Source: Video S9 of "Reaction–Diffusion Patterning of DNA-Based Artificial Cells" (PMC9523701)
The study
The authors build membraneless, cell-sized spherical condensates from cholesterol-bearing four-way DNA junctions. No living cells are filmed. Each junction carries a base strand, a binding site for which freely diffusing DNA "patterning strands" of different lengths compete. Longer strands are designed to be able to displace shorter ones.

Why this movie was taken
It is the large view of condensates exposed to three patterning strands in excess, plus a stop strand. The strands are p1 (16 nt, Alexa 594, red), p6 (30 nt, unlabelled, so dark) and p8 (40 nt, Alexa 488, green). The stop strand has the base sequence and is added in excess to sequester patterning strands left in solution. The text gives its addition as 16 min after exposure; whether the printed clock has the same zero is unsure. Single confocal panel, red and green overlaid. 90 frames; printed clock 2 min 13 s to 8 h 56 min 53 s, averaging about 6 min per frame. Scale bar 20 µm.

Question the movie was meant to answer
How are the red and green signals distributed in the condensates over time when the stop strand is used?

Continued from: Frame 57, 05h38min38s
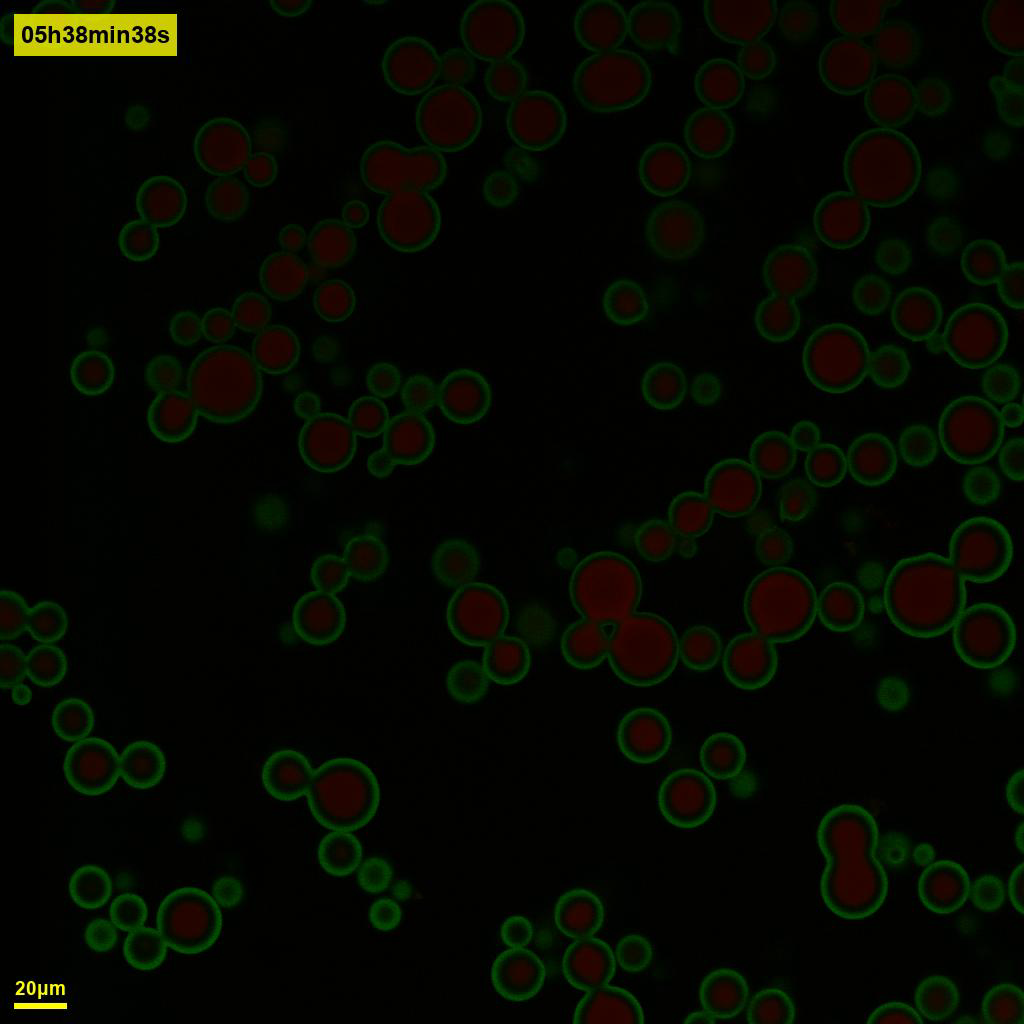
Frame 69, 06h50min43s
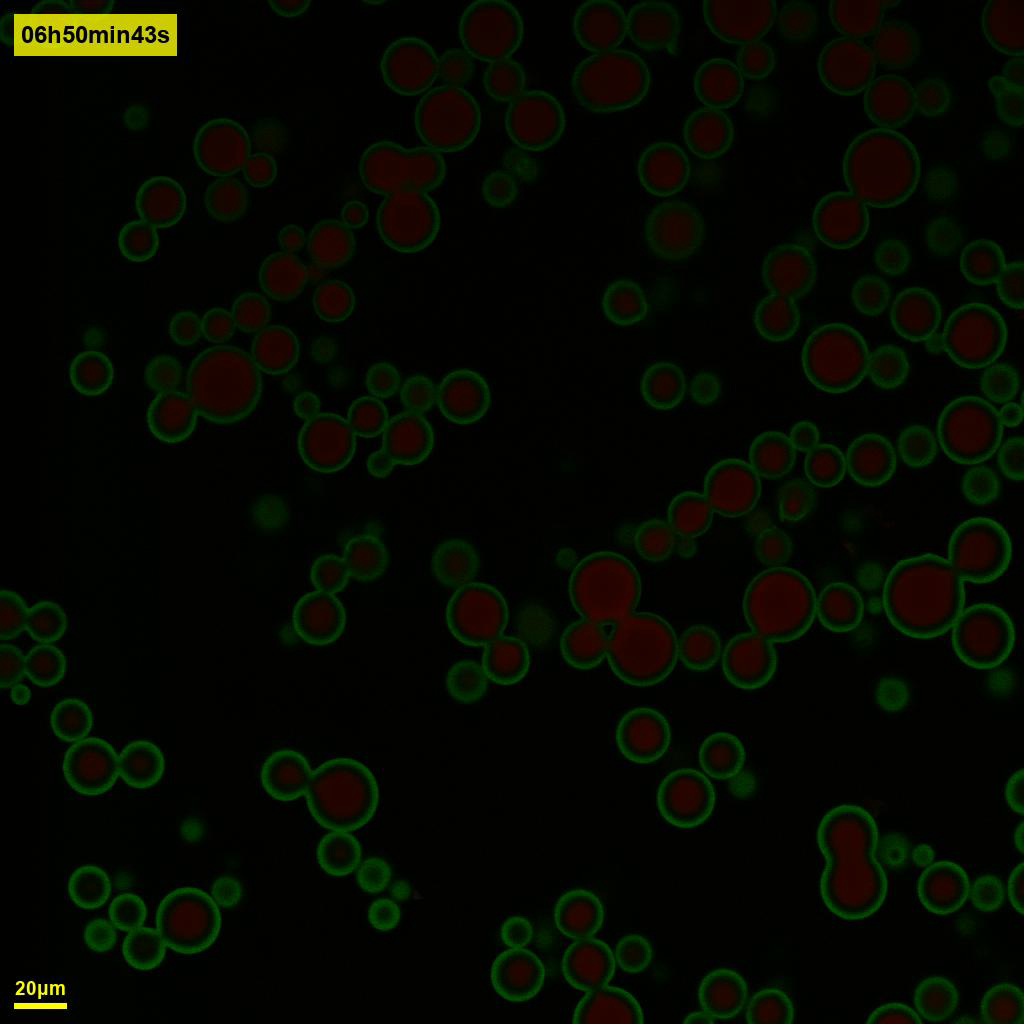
The condensates hardly changed over these 72 minutes, so the three-zone pattern has now been trapped for more than six hours. p1 cores and presumed p6 zones stay where they were, small condensates still hold traces of p1, and neither dye fades clearly. The necks and small enclosed gap persist, so the network still shows no flow.

The lock is not quite perfect. The inner face of the p8 shell now fades out over about 1.4 µm, against about 1.1 µm when the pattern first froze, while its outer face is as sharp as ever in mid-sized condensates. A focus shift should soften both faces, so a little p8 has probably spread a few tenths of a micrometre inward by rare release and rebinding.

The trapped state is probably kinetic rather than the most stable one. Similar-sized condensates still differ in core size and shell strength according to their early supply, whereas a system free to exchange strands should lose that history.

This movie alone cannot prove that the stop strand caused the arrest, because it contains no condensates without it. The condensates could in principle have exhausted the solution themselves, but the patterning strands were in excess, which makes sequestration by the stop strand the better explanation.

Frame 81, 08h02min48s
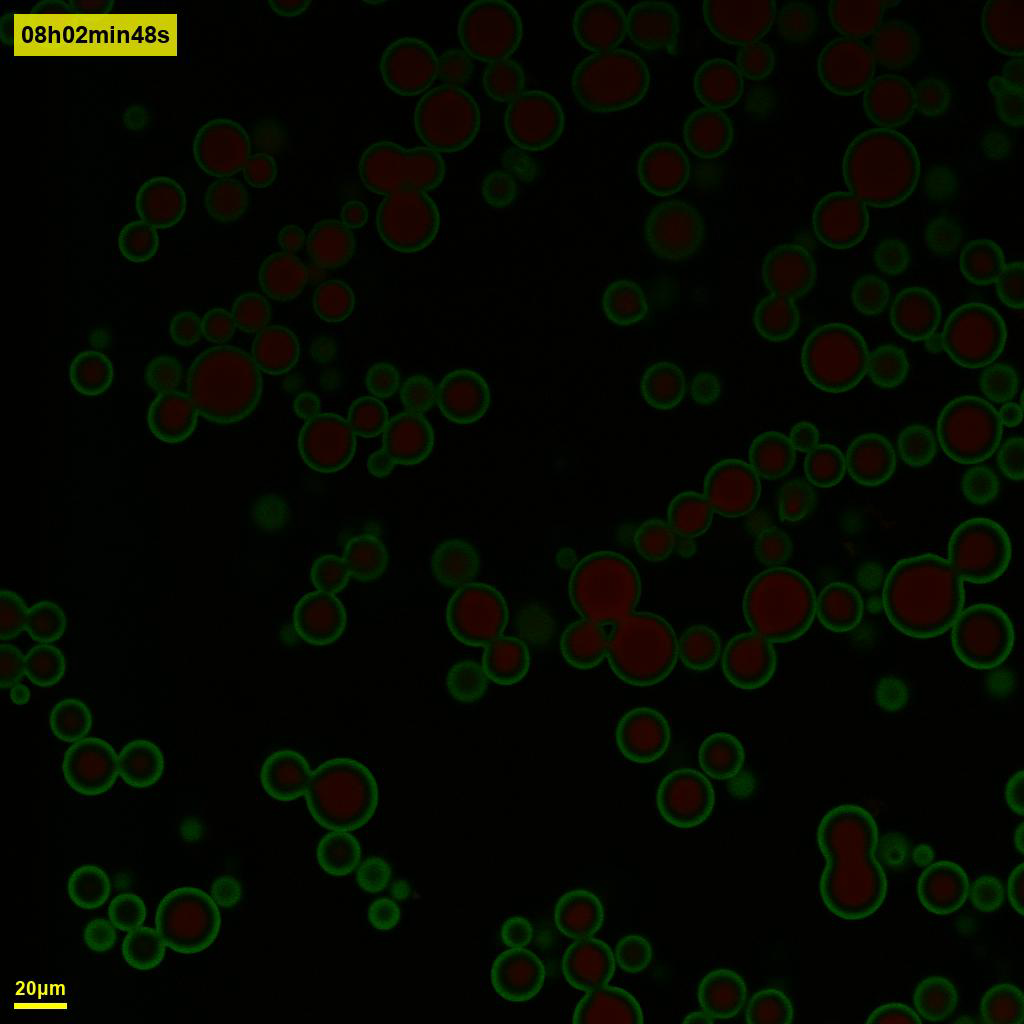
The condensates did not visibly change over these 72 minutes, so the three-zone pattern has now been trapped for about seven and a half hours, more than twenty times as long as it took to form. p1 cores, presumed p6 zones and p8 shells keep their boundaries at every size, traces of p1 remain in small condensates, and the necked doublet has not rounded up.

Neither dye clearly fades, which weakens my earlier preference for bleaching. Imaging has continued at a regular pace, so simple bleaching should remove a similar fraction of p1 signal per hour, yet the dimming seems to have been concentrated in the first hour or two. A small, loosely held p1 fraction may have escaped early and been captured by the stop strand, leaving stably bound p1. An early focus or detection drift could look the same, so this remains a guess.

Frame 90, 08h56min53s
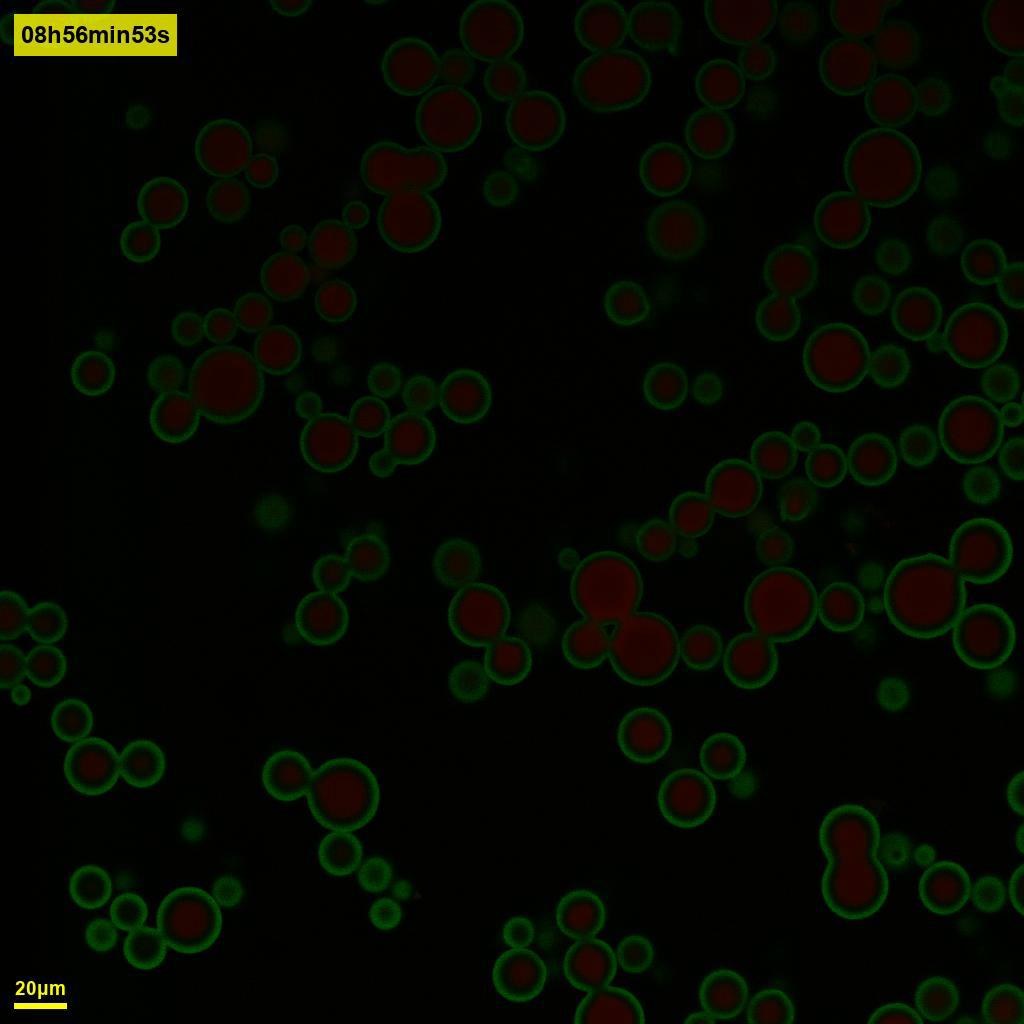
The condensates end the movie still locked in their three-zone pattern. Over these last 54 minutes the p1 cores, presumed p6 zones and p8 shells did not visibly move or fade, so the trapped state has now lasted more than eight hours. The necks and small enclosed gap also persist.

The final pattern reflects how far each front got from the surface before supply was lost. In the sparser areas, p8 shells are similarly thick across sizes, so large condensates keep a broad p1 core, while the smallest keep only a trace or a dark centre. Crowded condensates, supplied less, kept thinner shells and larger cores.

The arrest became apparent about 26 to 32 minutes on the clock, soon after the condensates were jolted between 14 and 20 minutes, which fits stop-strand addition near 16 minutes with strands already inside finishing their exchange. A companion movie with the same three strands and no stop strand supports the cause: there p1 is gone by about 25 minutes and p8 fills nearly every condensate by about an hour. Its fronts ran faster from the start and its condensates are sparser, so it is not a perfectly matched control. p6 remains inferred.

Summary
These artificial cells are porous DNA condensates whose base strands capture diffusing strands. Short p1 enters fastest; longer strands can displace it. At 2 min, p8 held a thin outer shell and p1 a ring just inside, with empty cores in large condensates. By about 20 min p1 had reached nearly all centres, while displacement from the surface pushed it into shrinking cores behind a dark zone, presumably p6. Some of the smallest condensates lost p1 from the focal plane. Between 14 and 20 min the condensates were jolted by about 5 µm, probably when the stop strand was added. Fronts slowed by 26 min and nearly stopped by 32 min, as expected if it captured the remaining free strands. The zones then persisted to 8 h 57 min, and the necked doublet never rounded up, so the network barely flowed. From 26 min on, p1 dimmed to about a third and peak p8 to about 60%, mostly within the first two hours and without retreat of the zones.

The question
With stop strand, p8 stays in a peripheral shell and p1 in the core, separated by a dark zone. Large condensates keep broad p1 cores; small ones keep a trace or none. The 2 min frame shows the fronts entering, 26 min the established pattern, and 1 h 08 min, 4 h 27 min and 8 h 57 min its persistence despite fading. The movie answers the distribution question clearly. It has no condition without stop strand, but the companion movie of the same three strands does: there p1 is gone by about 25 min and p8 fills nearly every condensate by about an hour. That supports the stop strand as the cause, although fronts there ran faster from the start and condensates are sparser. The jolt fits addition at 16 min on this clock. p6 is inferred, and brightness cannot be read directly as bound amount.

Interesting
1. Both dyes fade quickly after the jolt and then level off, although imaging keeps the same rhythm; p8 falls about 30% between 20 and 26 min alone. Steady bleaching should not level off. Companion movies imaged more often show almost no fading: p1 alone stays flat for 20 min, and p8 without stop strand loses only a few percent over half an hour, though strands in solution could replace bleached ones and the light may have differed. Loss of a loosely held fraction to the stop strand is possible, but p1 cores do not empty from their edges. Low confidence in any cause. Add stop strand to condensates holding p1 alone, image some fields rarely, swap the dyes, and measure strands in solution.

2. Condensates in crowded clusters keep thinner p8 shells and larger p1 cores, even at similar sizes: near 11 µm radius, the p1 edge lies about 3.6 µm deep in crowded areas and 5.2 µm in sparse ones at 26 min. Neighbours probably compete for strands, so position sets the pattern. Moderate confidence; uneven mixing could do the same. Vary condensate density, or stir during exposure.

3. Where condensates touch, p1 cores taper toward the contact at 26 min, probably because the neighbour shields that surface from p6 and p8. The tapers keep their shape to the end. Over the same hours the inner face of the p8 shells blurs slowly, from about 1.1 to 1.4 µm wide, while the outer face stays sharp in mid-sized condensates, so bound strands probably do exchange locally, but very slowly. Moderate confidence in both. Take z-stacks of touching pairs, and photobleach p8 at the inner face to look for recovery.

